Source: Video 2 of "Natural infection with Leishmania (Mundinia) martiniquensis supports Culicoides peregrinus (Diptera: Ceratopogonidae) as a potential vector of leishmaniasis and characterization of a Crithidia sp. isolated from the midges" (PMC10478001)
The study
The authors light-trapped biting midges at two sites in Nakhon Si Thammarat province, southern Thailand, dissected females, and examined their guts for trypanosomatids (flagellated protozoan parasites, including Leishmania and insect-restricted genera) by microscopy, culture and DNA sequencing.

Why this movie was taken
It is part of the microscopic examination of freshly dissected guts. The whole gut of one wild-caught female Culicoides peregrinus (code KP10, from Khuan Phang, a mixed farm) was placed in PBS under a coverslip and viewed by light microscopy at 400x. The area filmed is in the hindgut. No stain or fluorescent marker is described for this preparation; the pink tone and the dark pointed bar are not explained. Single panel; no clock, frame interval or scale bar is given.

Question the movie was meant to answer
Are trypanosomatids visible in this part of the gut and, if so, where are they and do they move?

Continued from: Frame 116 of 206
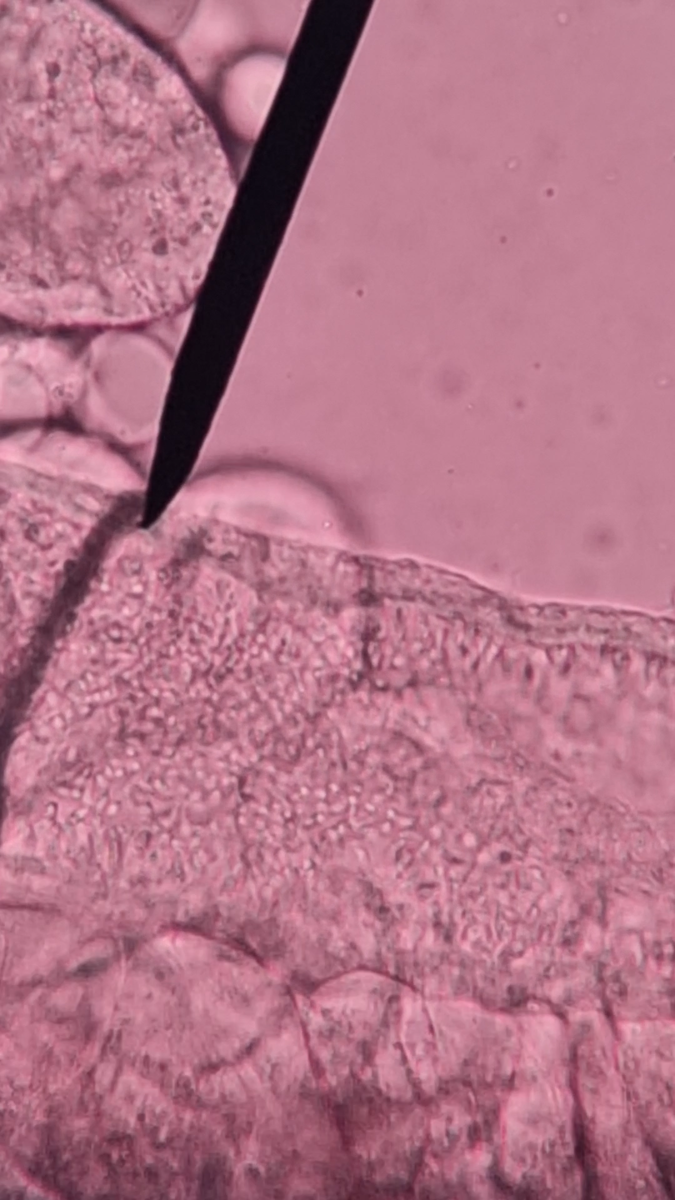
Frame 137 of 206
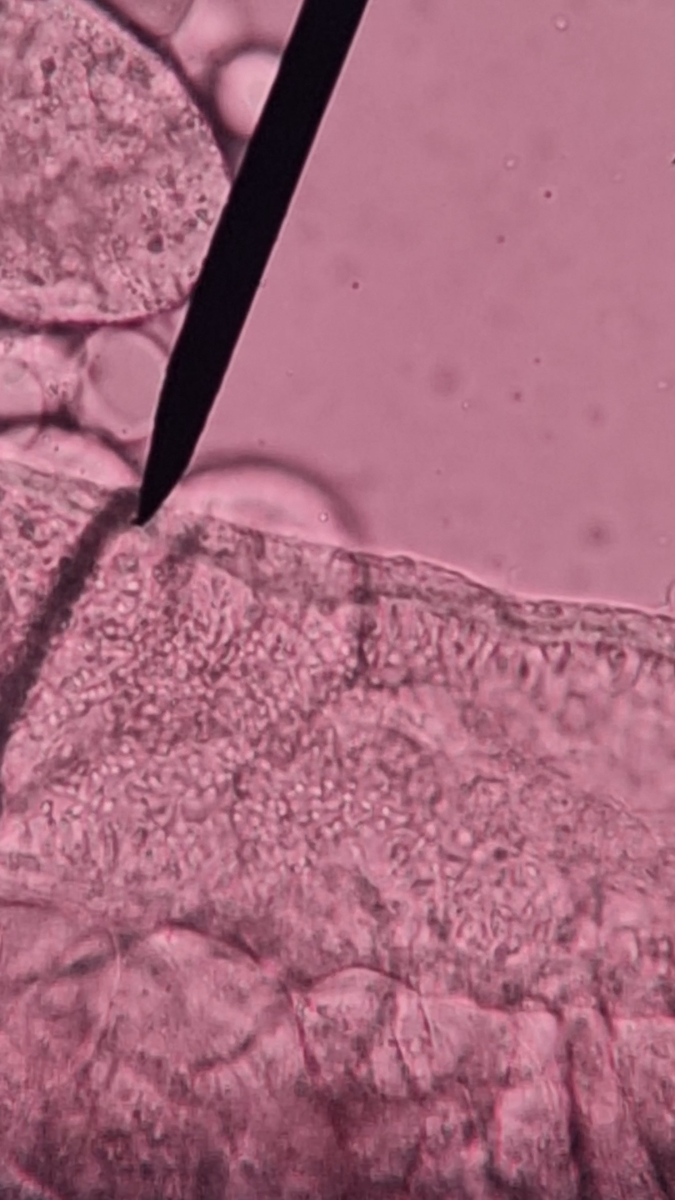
Movement continues in scattered pockets while the bulk of the hindgut contents stays fixed. The dark body at the edge of the clearer zone changes from compact to elongated by about frame 124, then lies against the slender strand almost without moving to the end. Free specks in the PBS go on jostling meanwhile, so this stop is more like a cell resting or attaching than a loose particle, though a passive body caught on the strand remains possible.

In the dense pocket the pale oval persists but narrows, and the deeper pocket changes strongly from frame to frame, consistent with an anchored body wriggling about one point. The row of short elements and the large dark granule stay in register with the wall, so nothing is mixing or carrying the mass along.

No contraction crosses the wall or far border. The tissue beyond brightens and then darkens with its compartments unchanged, the same lighting change as before.

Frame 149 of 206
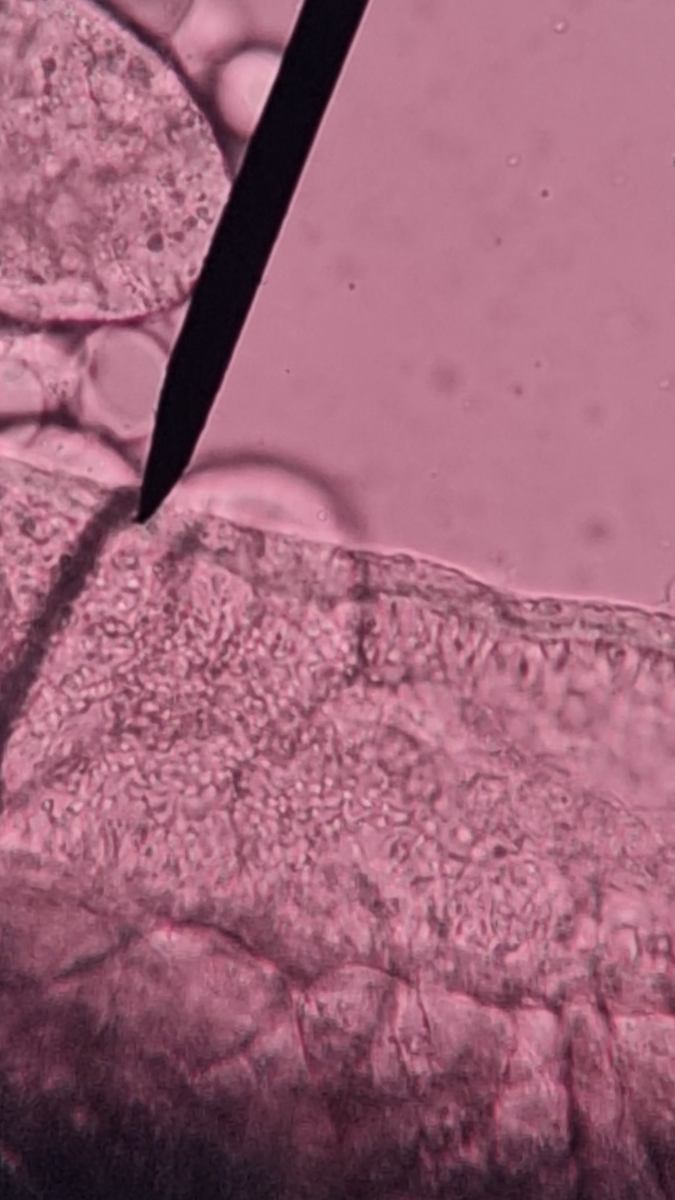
More of the crowded mass is active in this interval. A round dark body is distinct in the pocket midway between the pointer tip and the far border from about frame 146, the dense pocket and the deeper one keep changing, and a further spot near the dark band that meets the gut begins to alter its contrast. The dark body by the slender strand stays nearly still until late and then shifts only slightly. Separate bodies thus move at different times, as live cells would.

Free specks in the PBS shift in differing directions, as Brownian motion would produce. That jostling is small, and the larger bodies inside the active pockets change more from frame to frame.

The hooked body and the slender, parallel ones near the far border hold their places with no more than background flicker; they could be anchored parasites or striated tissue. The shadow returns beyond that border without altering its scalloped outline, so no contraction accompanies it.

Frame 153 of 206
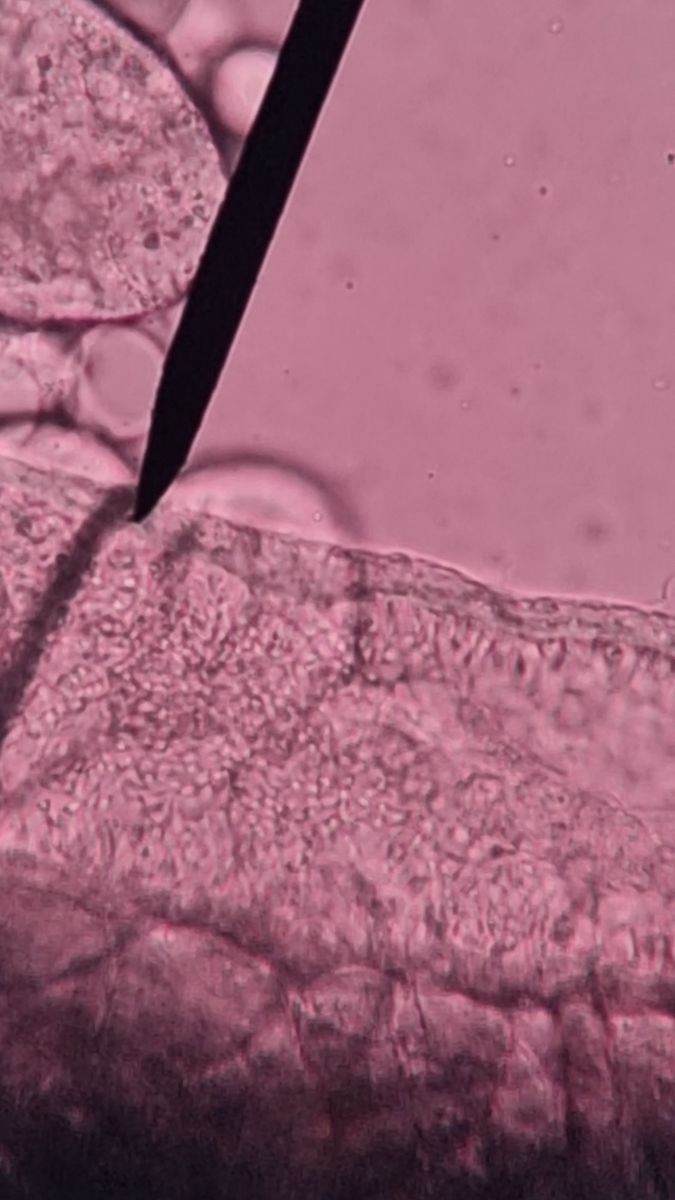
Bodies at several sites in the hindgut move over these four frame steps. At the edge of the clearer zone, the dark body stretches into a spindle and shifts about its own length along the edge of the mass by frame 152, then shortens again beside the strand. Such lengthening and shortening fits a slender flagellate tilting or bending. The dense pocket rearranges too, its pale body appearing bent, and the round dark body midway across the mass fades and sharpens.

In the rounded patch beside the large dark granule, by contrast, the slender bodies lie at several angles in a loose mesh, and none visibly leaves or crosses it. Flagellates packed or anchored together could look like this, as could a granular epithelial cell. The granule tapers to a point that does not sweep, so it gives no evidence of a flagellum.

The far border keeps its scalloped outline while the shadow deepens, so no contraction is visible.

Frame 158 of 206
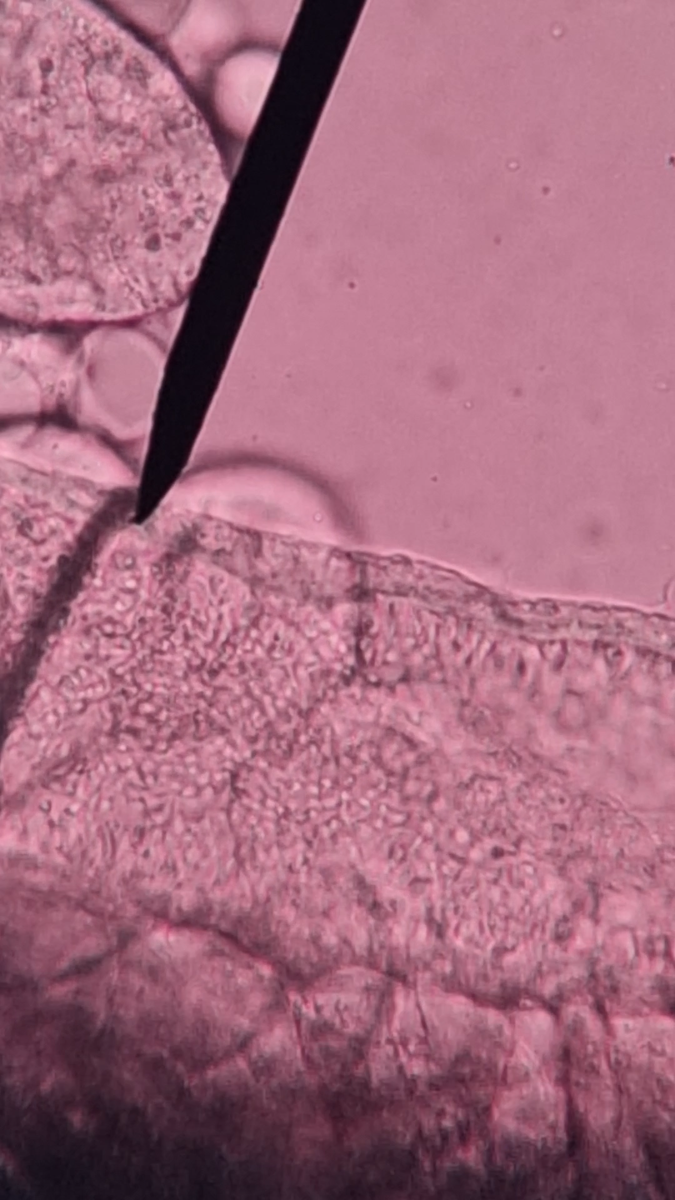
The pocket midway between the pointer tip and the far border now shows some of the strongest movement in the gut. A round dark body shifts within it and is gone by frame 157, replaced by pale, elongated bodies lying in new directions. Its fixed neighbours stay sharp, so cells turning or pushing past one another explain this better than a general focus change. The spot near the dark band at the gut edge and the dark body by the slender strand also change shape or place.

The rounded patch beside the tapered granule keeps its mesh-like arrangement, and the granule keeps its position and the direction of its point. It is therefore probably a fixed inclusion, debris or an immobile cell, and the patch could be anchored or packed trypanosomatids or granular epithelium.

The shadow lifts slightly from the far compartments while their boundaries keep their shapes. Lighting has changed, and no gut contraction is visible.

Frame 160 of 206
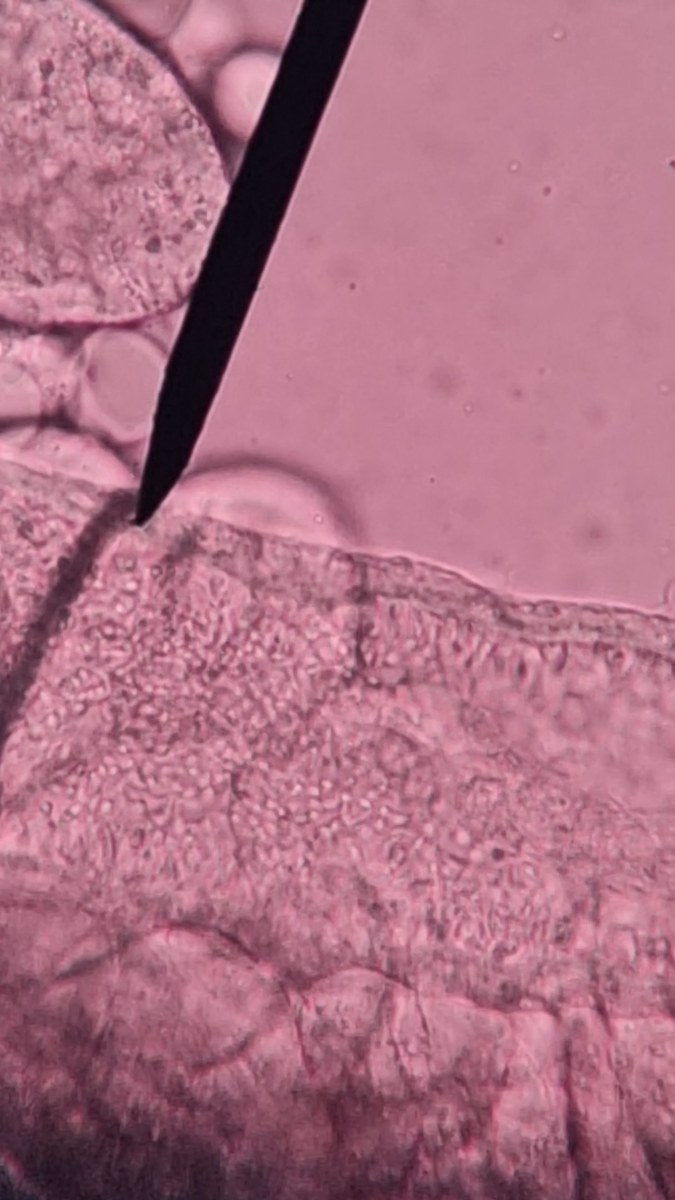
Two frame steps are enough to catch bodies moving at several sites. The dark body by the slender strand appears compact at frame 159 and is a thin, tilted streak at 160, as an elongated cell turning would be. A dark spot comes into view beside the rounded, translucent body, and the deeper pocket in the dense mass changes again. These are separate, local events; the large dark granule and the row of short elements do not share them.

Near the far border, the hooked body keeps its bend and the slender ones stay upright and side by side. Live flagellates anchored by one end could hold such an array, but I see no free end sway beyond background flicker, so fixed striations or granular tissue remain possible.

The shadow keeps lifting beyond the border. The better-lit compartment shows only faint granularity, fitting a large epithelial cell or fold, and its boundaries do not contract.

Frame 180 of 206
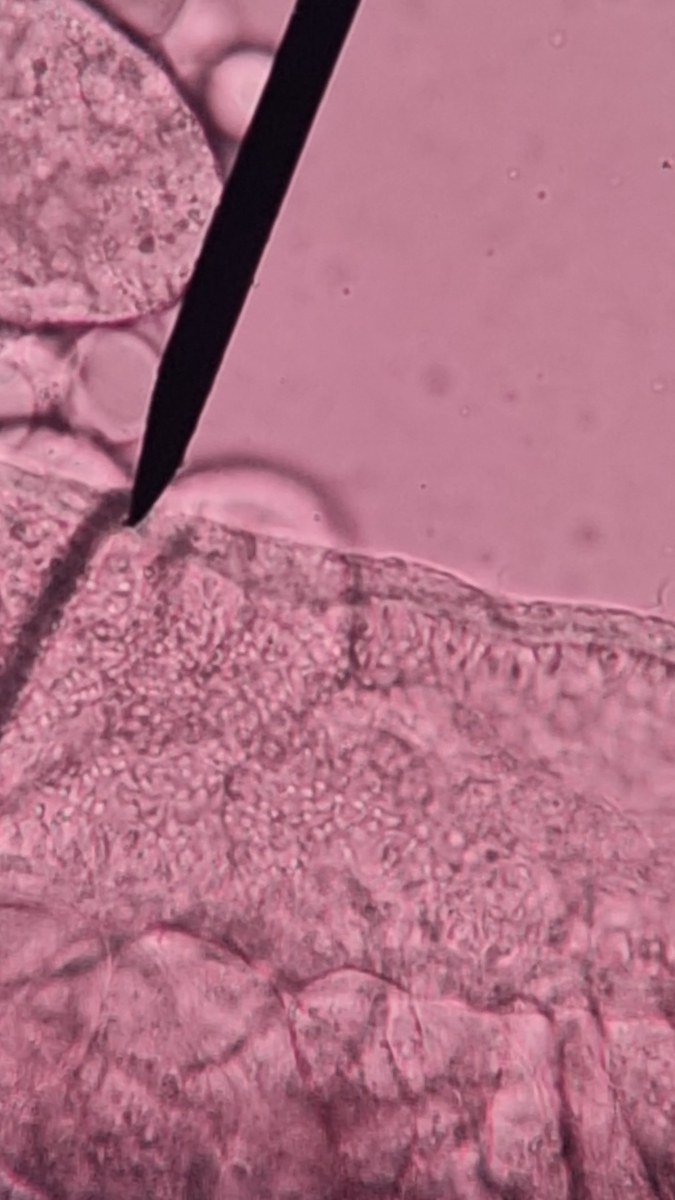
The dark body by the slender strand keeps turning and shifting without leaving its pocket: a tilted streak at first, compact and round near frames 168 to 170, then drawn out along the strand, and round again at the end. Repeated changes between round and slender outlines fit an elongated flagellate seen alternately end-on and side-on. Midway across the mass, a bright body stands out around frames 165 to 171 and gives way to other shapes, so this pocket is active too.

Outside the gut, the followed PBS specks all end slightly closer to the wall, so a weak drift adds to Brownian motion. The bodies in the gut do not follow it, so their movement is not simply borrowed from the bath.

The hooked body and its parallel neighbours stay in place, probably anchored or part of the tissue. The shadow varies over the far compartments without moving their boundaries. Fine, pale strands across the largest, perhaps muscle fibres, tracheoles or creases, do not visibly shorten.

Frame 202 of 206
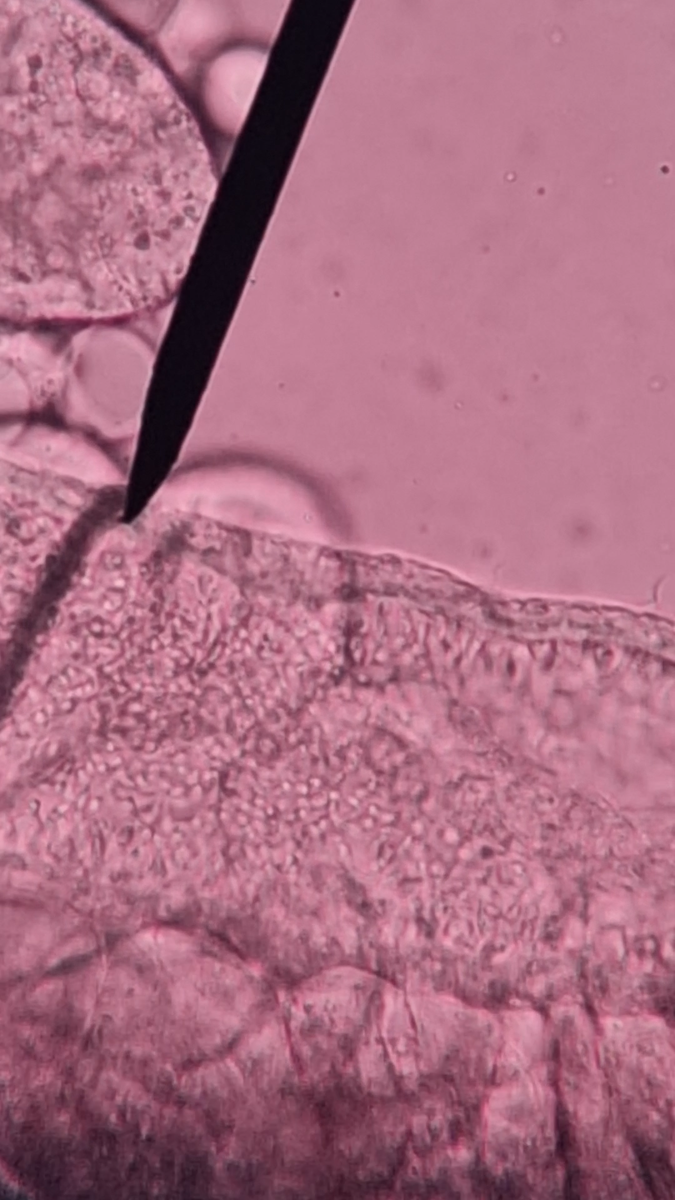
The dark body at the edge of the clearer zone shows its clearest change of orientation. It lies stretched along the slender strand around frames 188 to 190, then stands across it as a narrow upright streak at about frames 196 to 201, and by 202 is a curved form reaching into the clearer zone. One elongated cell swinging and bending about a point near the strand would give this sequence, and tethering would explain why it never swims off. I cannot exclude a second body entering the same spot, and no flagellum is resolved.

Several pockets in the dense mass also keep changing, while most bodies, the row of short elements and the large dark granule hold their places. Free specks in the PBS shift a little and not all the same way, so flow is not driving the movement.

The wall and scalloped far border move only with the whole field, and the returning shadow leaves them unchanged, so there is no visible contraction.

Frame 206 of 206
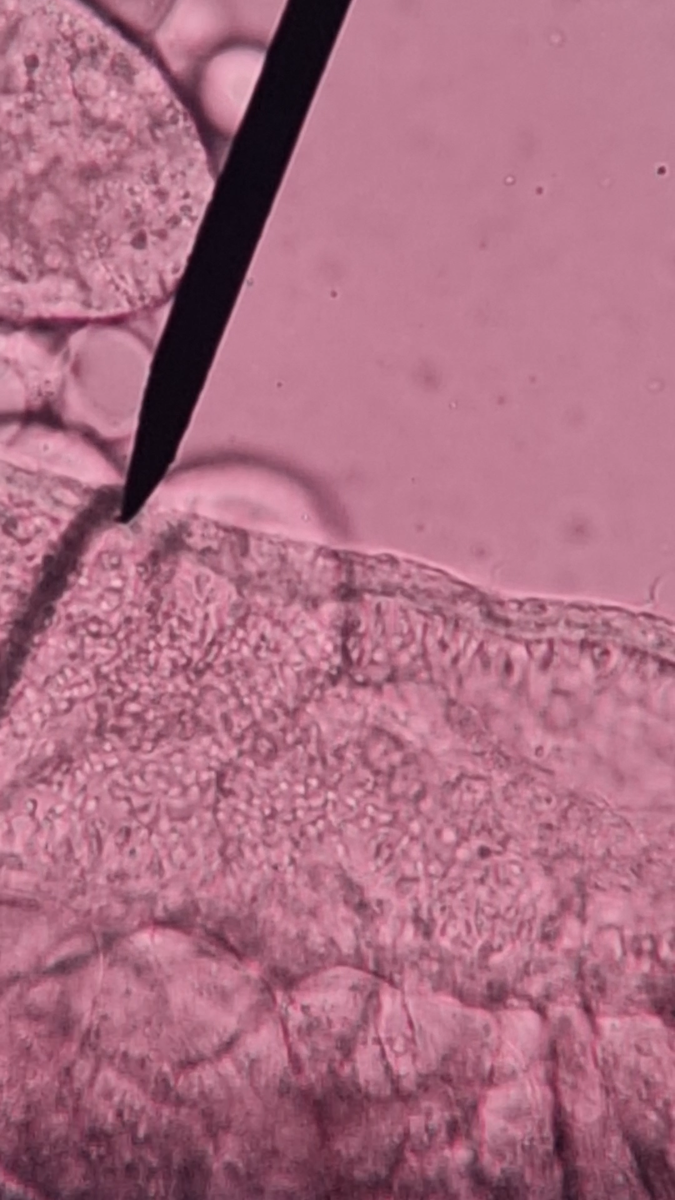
The hindgut ends with its wall still and some of its small bodies moving. At the edge of the clearer zone, the curved form changes within one frame into a compact dark body with a bright rim, which then turns slightly but stays there. This fits an elongated cell tipping end-on, and the step is too abrupt for the slow jostling of the specks outside. Pockets in the dense mass also change to the end.

Most other bodies keep their neighbours and orientation, including the pale, rounded ones and the slender ones near the far border. Trypanosomatids anchored or packed against the lining, where they would resist being flushed out, would show such a still majority; some of it may instead be granular epithelium.

The movie shows no contraction wave, though muscle held at steady tension would look the same. Local motility is probable, but without resolved flagella or a known frame interval, neither the cells' identity nor their beat can be established.

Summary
The hindgut takes in midgut residue and Malpighian tubule urine, recovers water and ions, and expels the rest. A parasite living there has to resist being flushed out, and in other insects trypanosomatids do so by anchoring to the cuticle through a modified flagellum (PMC10734937).

This midge's hindgut is crowded throughout with small, rounded to elongated bodies, and short, parallel elements line one stretch of its wall. Most keep their places from frame 1 to 206, so they are probably attached or packed, if they are not part of the tissue. A minority moves. At least five separate pockets, a few percent of the crowded area, change far more than the neighbouring lobe does. At the edge of the clearer zone one dark body shifts, rests, and alternates between round and slender outlines (frames 35, 60, 152, 170, 200 and 206).

No contraction wave passed. The shadow over the far tissue came and went with shifts of the whole field, so it was lighting. Specks in the PBS jostled slightly, with a weak net drift toward the gut. Frame numbers cannot be converted to elapsed time.

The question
Probably yes. The movie shows abundant bodies compatible with trypanosomatids inside the hindgut, densest between its wall and the scalloped far border, with a possible attached row under the wall. No flagellum, nucleus or kinetoplast is resolved, so identity is not established, and granular epithelium could account for some of the still bodies.

Some of them move. The dark body can shift by about its own width in one frame, while smaller free specks typically move about a tenth of that, so Brownian motion is an unlikely sole cause. Movement is local wriggling, turning or short displacement; no body crosses the lumen. Some cells are therefore probably alive and tethered or confined. Motile bacteria, or passive bodies pushed by unseen neighbours, are not excluded.

The site bears on identity. In laboratory Culicoides sonorensis, Leishmania (Mundinia) were not found in the hindgut (PMC8221790), whereas Crithidia attaches to hindgut cuticle in mosquitoes (PMC11520290) and its DNA occurs in Culicoides of southern Thailand (PMC9696774). Position alone cannot name the species.

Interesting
1. Rounded bodies fill the middle of the mass, while elongated ones stand side by side near the far border and in a row under the wall (frames 1 and 206). One attached carpet could look like this, seen end-on in the middle and side-on at its edges. Confidence: low to moderate. Test: focus through the gut, then use electron microscopy to look for flagellar attachment plaques.

2. Movement is confined to pockets in a still mass, and these flare at different times (the mid-mass pocket most strongly at frames 153 to 158). The pockets may be fluid gaps where cells are free to beat, or places where cells are dividing and detaching. Confidence: moderate for movement, low for its cause. Test: film faster at higher magnification and track labelled flagella.

3. The dark body alternates movement with rest beside a slender strand (still near frames 124 to 144, reorienting at 186 to 206). It may be tethered by its flagellum. Confidence: low to moderate, because a snagged body or two bodies could mimic this. Test: look for an attached flagellum and compare the motion before and after fixation.

